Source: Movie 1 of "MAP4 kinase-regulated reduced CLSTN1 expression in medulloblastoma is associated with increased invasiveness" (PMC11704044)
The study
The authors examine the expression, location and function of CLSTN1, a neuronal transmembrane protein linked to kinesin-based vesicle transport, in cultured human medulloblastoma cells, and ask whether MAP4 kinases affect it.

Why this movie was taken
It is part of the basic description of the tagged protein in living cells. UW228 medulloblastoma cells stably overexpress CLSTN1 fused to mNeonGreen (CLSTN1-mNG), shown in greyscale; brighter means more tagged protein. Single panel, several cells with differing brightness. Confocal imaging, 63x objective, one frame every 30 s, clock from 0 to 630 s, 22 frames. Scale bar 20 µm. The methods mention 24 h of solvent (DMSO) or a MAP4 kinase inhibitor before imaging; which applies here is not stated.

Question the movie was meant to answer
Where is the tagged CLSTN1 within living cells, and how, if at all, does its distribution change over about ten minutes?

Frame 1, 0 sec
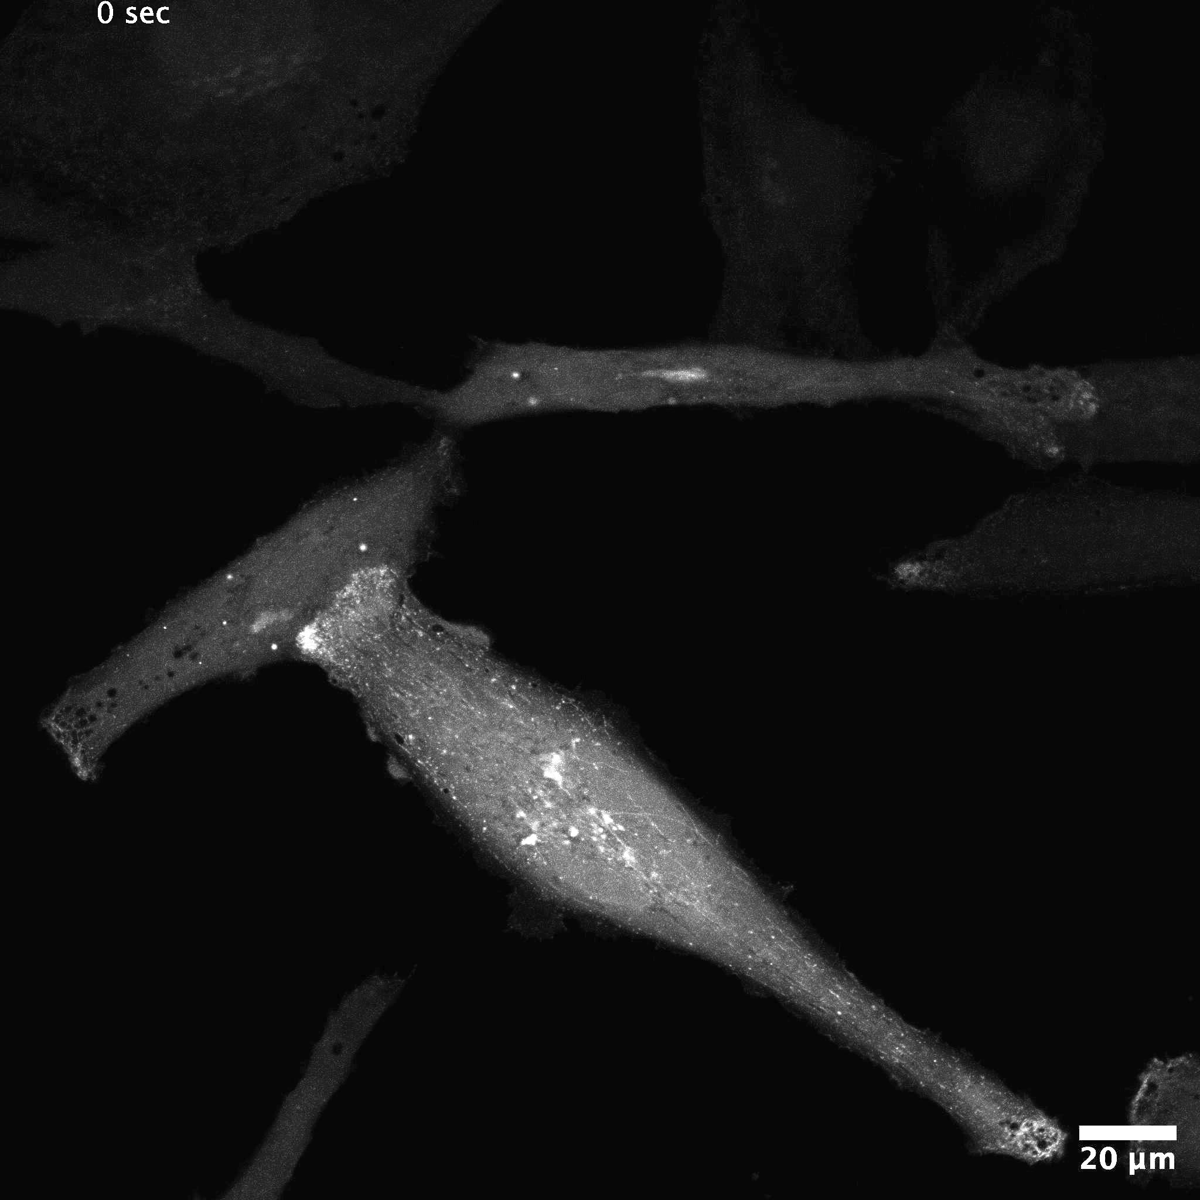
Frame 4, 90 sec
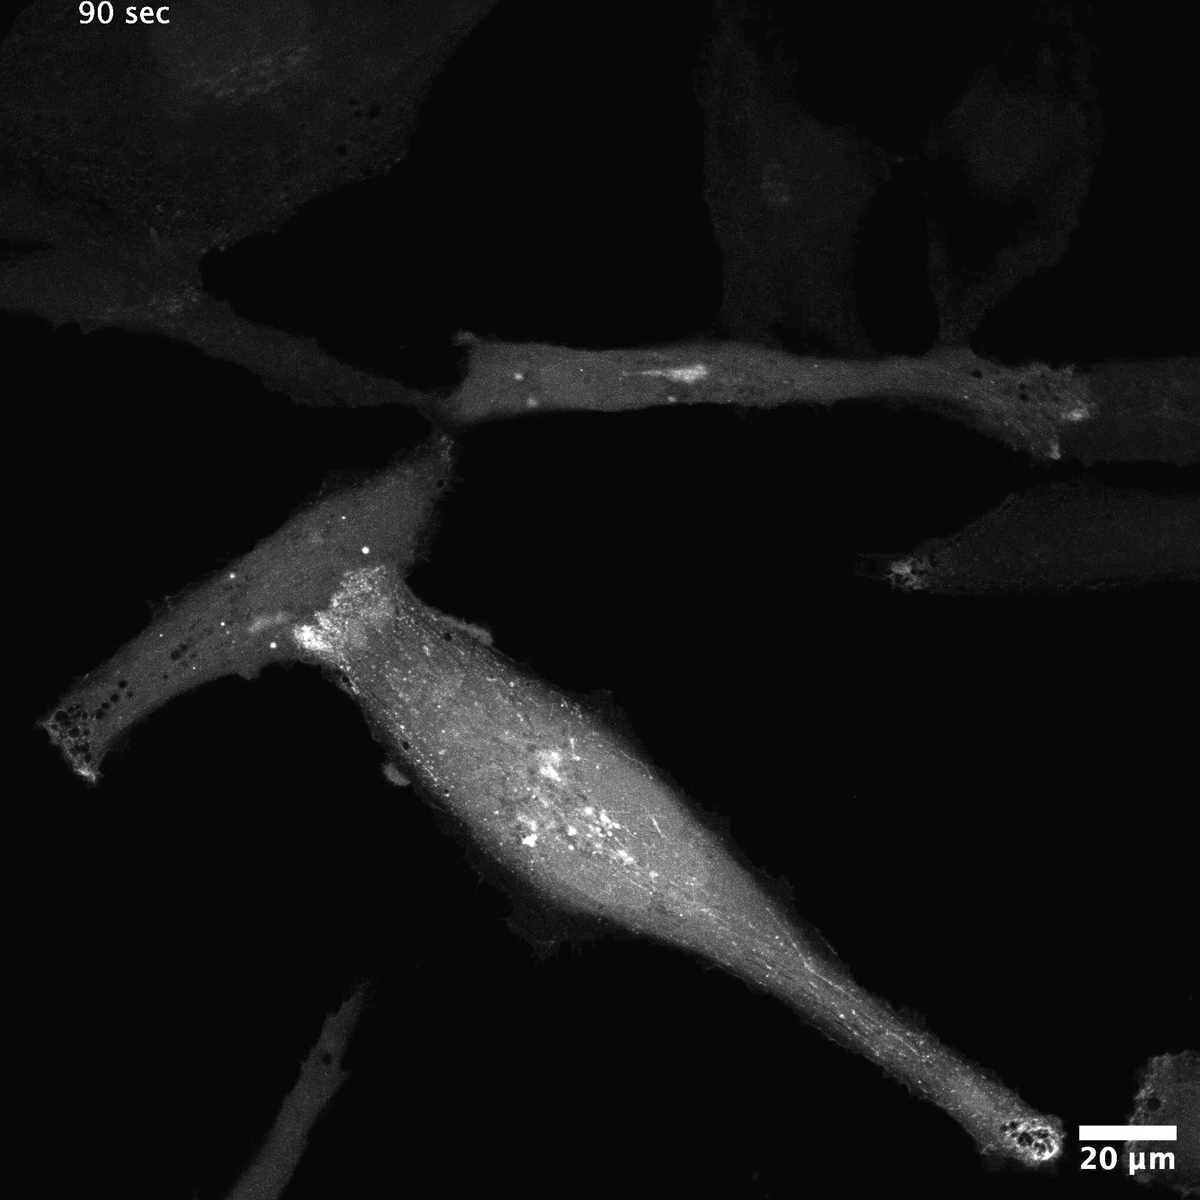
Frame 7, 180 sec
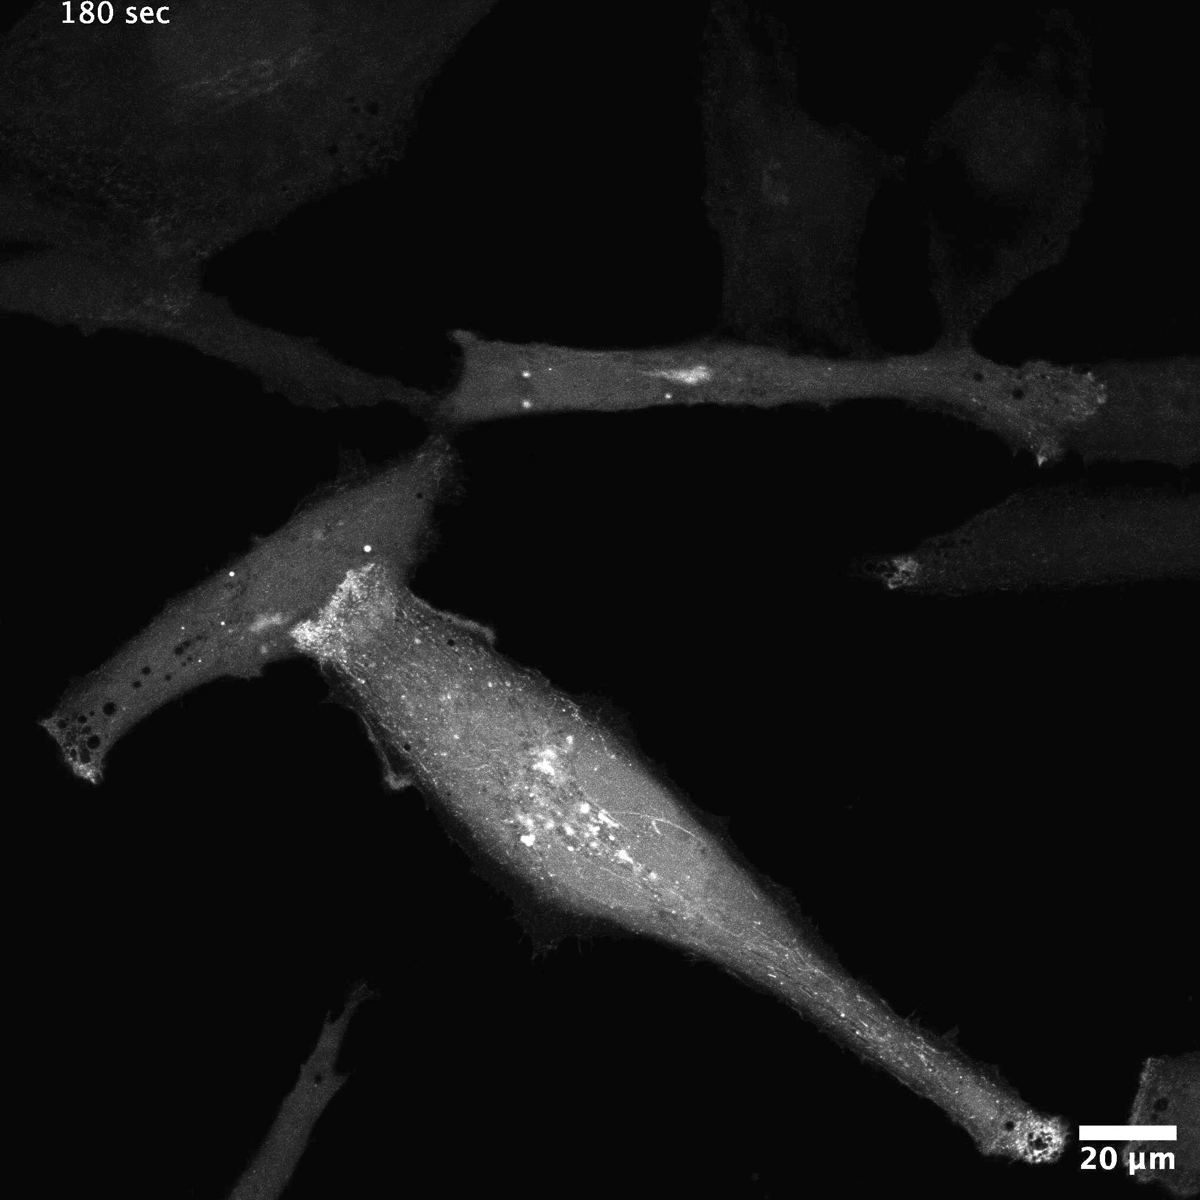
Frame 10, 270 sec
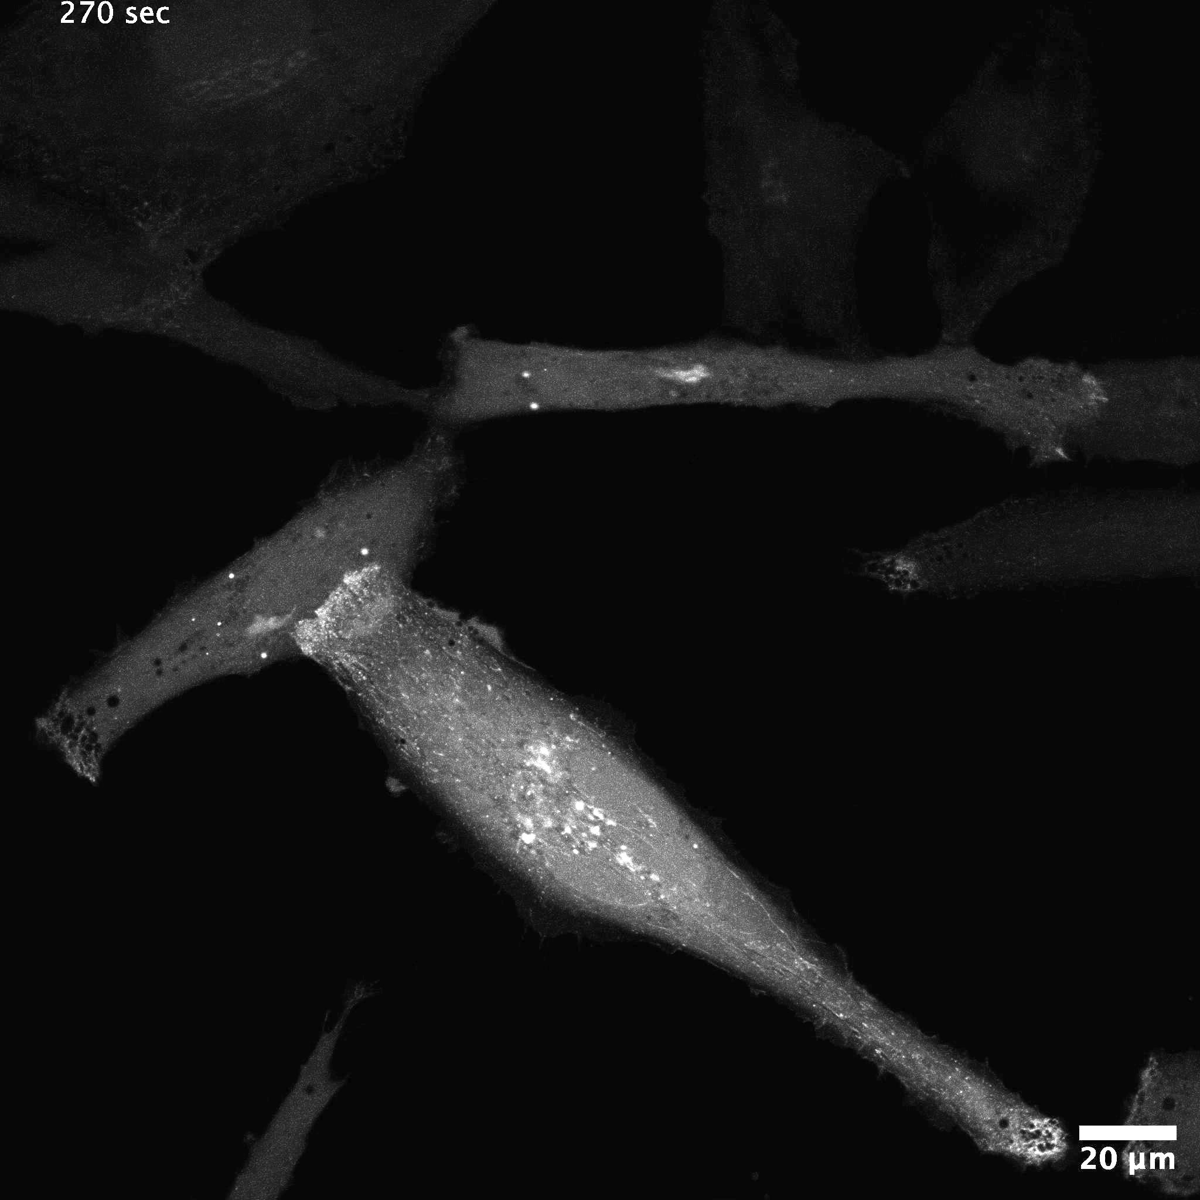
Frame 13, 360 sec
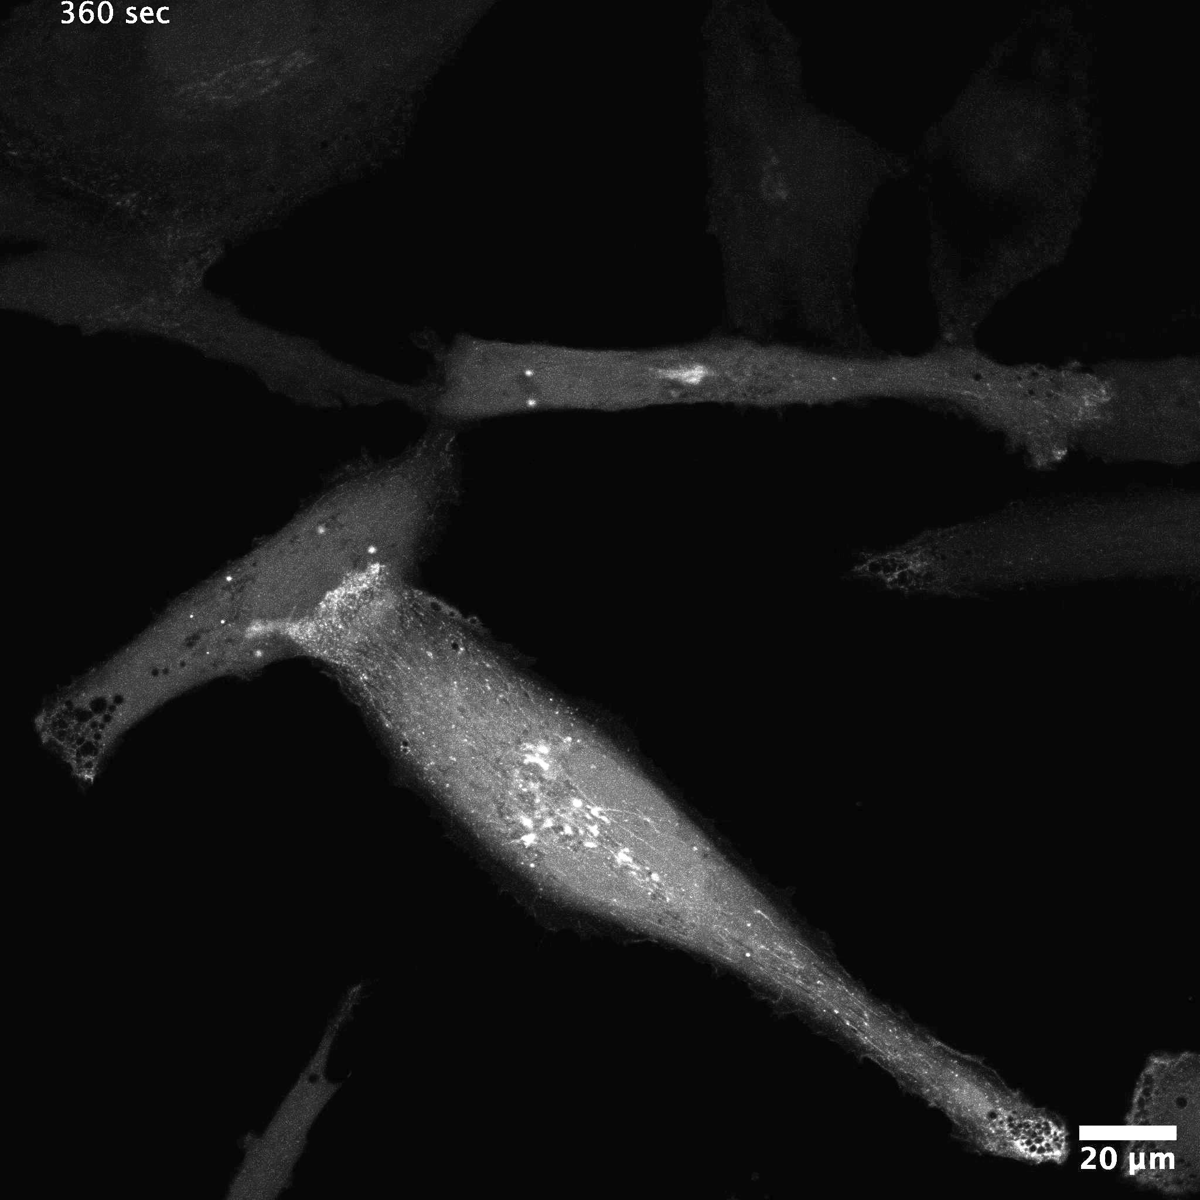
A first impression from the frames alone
One track, two kinds of tubule: two depart, the third stays attached and creeps. Frames: three long CLSTN1-mNG threads appear in turn on nearly the same curved path. The first two lose their cluster link and shift outward (about frames 1-4 and 5-11). The third (from about frame 12-14) stays linked to the clusters and extends slowly to the end. Established: calsyntenin-1 binds kinesin-1 light chain, and Golgi or endosomal tubules are drawn out along microtubules and then cut. Inference: one stable microtubule bundle beside the nucleus may be a preferred exit route, and the failed release may reflect delayed fission or weaker pulling. Slow focal drift could also hold a thread in view longer.

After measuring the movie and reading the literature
Three protein-filled threads follow one route outward
In one tumour cell, three thin threads carrying the tagged protein appear in turn along nearly the same path beside the nucleus; two move away and the third still seems joined at its source when filming stops, and the source paper already shows these three passages.

A cell that ships membrane from its centre to its edge can draw it into long tubes that motors pull along microtubules. The first reader saw three such threads of tagged CLSTN1 on one route, two leaving and the third staying joined. The succession is real in this one cell. The two kinds of tubule are not established.

What went against the claim comes first. The third thread has a gap beyond 12 µm from the path's start in all seven frames from 16 to 22 with a narrow measuring band; a wider band closes it in three of seven at the usual threshold and in none at a strict one. Its front makes no net progress from frame 16 to 20, then advances 5.6 µm in the last 60 s. The bright clusters double in thresholded area during the movie, so focus or brightness may help it look persistent. The movie ends before its fate is known.

What holds up: the second thread loses its cluster link between frames 7 and 8, contrast 1.35 to 0.44, and its rear travels 20 to 43 µm in 60 s. The first loses its link between frames 2 and 3. A static fibre would not shift like this, and drift is under half a pixel. Part of the second thread lingers at 42-50 µm in frames 11-14, so even that release is not clean. Near the clusters, the third keeps signal in eight of eight frames, 15-22.

The three paths differ by 0.4-1.2 µm, yet sit 1.25-1.5 µm from a cell edge that moves inward. One microtubule, a bundle, or a narrow corridor between nucleus and edge would fit. No marker distinguishes them; motor, track and cutting are untested.

One independent cell viewed in full shows a single outward thread and no second passage on its track. A further cell was only sampled. The crop movie is this cell again.

The source paper states three consecutive passages and plots them from this cell in Fig. 4B, with the third still near the nucleus at 630 s. The movie is thus its Movie 6. Fig. S5A could not be seen. Track re-use is known for post-Golgi carriers (PMC6605799), and long attached tubules occur when fission is blocked (PMC5665954). What is left is one uncertain, possibly attached thread in one cell: little beyond the printed result.

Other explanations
1. Thread 3 is an unfinished passage like 1 and 2: about 0.6. It overlaps with the best explanation and removes the need for a second class.
2. Focus or brightness change makes thread 3 look persistent or longer: about 0.4 as a contributor. For: cluster area doubles and distal pieces come and go at frames 16-18. Against as sole cause: front moves 5.6 µm in frames 20-22.
3. Thread 3 is two or more aligned pieces rather than one attached tubule: about 0.35. For: the gap beyond 12 µm. Against: it looks joined by eye in frames 19-22 and the gap closes with a wider band in 3 frames.
4. Parallel tracks confined to one corridor between nucleus and cell edge: about 0.3. Offsets exceed the 0.21 µm pixel, though the edge moves inward with the threads.
5. Overexpression alters membrane handling: about 0.2. The source paper says CLSTN1 overexpression causes ER and Golgi stacking and its blot shows strong overexpression; no control here.
6. One static fibre crossing focus: about 0.04 for threads 1-2.

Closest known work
Nearest: PMC11704044, the source (opened): same cell, same three passages. Left as new: only that the third may stay joined and differ in timing.
PMC6605799 (opened at passages): 'the same tracks are used several times by distinct transport carriers' from the Golgi. Same: repeated use of a track. Differs: HeLa cells, synchronised cargo, not CLSTN1.
PMC5665954 (opened at passages): RAB6 carriers leave at Golgi fission hotspots; blocking KIF20A or myosin II leaves long tubules connected to the Golgi. Same: few exit sites, attached tubules. Differs: RAB6, and attachment follows inhibition.
PMC5397401 (opened at passages): Clstn-1 as kinesin adaptor regulating endosomal transport in zebrafish neurons. Differs: microtubule comets, not tubules.
PMC2749942 (title and opening only): kinesin-1 prefers stable microtubules. No membrane tubules in the part read.

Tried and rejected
An earlier version of this report said thread 3 moved about six times more slowly than thread 2. That compared a front with a rear and is withdrawn: by fronts, about 0.09 µm/s (thread 3, frames 20-22) against about 0.25 (thread 2, frames 8-10, with a threshold-dependent start), and thread 3's front is poorly defined. 'Still attached' is narrowed to signal kept near the clusters, because the gap test went against continuity. In a check the segment filter dropped pieces starting before 10 µm, so its blanks for thread 3 were not read as absence; a check repeats it without the filter. The stretch at 13-17 µm was mostly not above the thread-free level for thread 3. A first saturated kymograph was replaced. Regional brightness medians fell outside the cells and were not used. Nucleus/cytoplasm ratio gave no clear focus trend. Stage drift rejected.

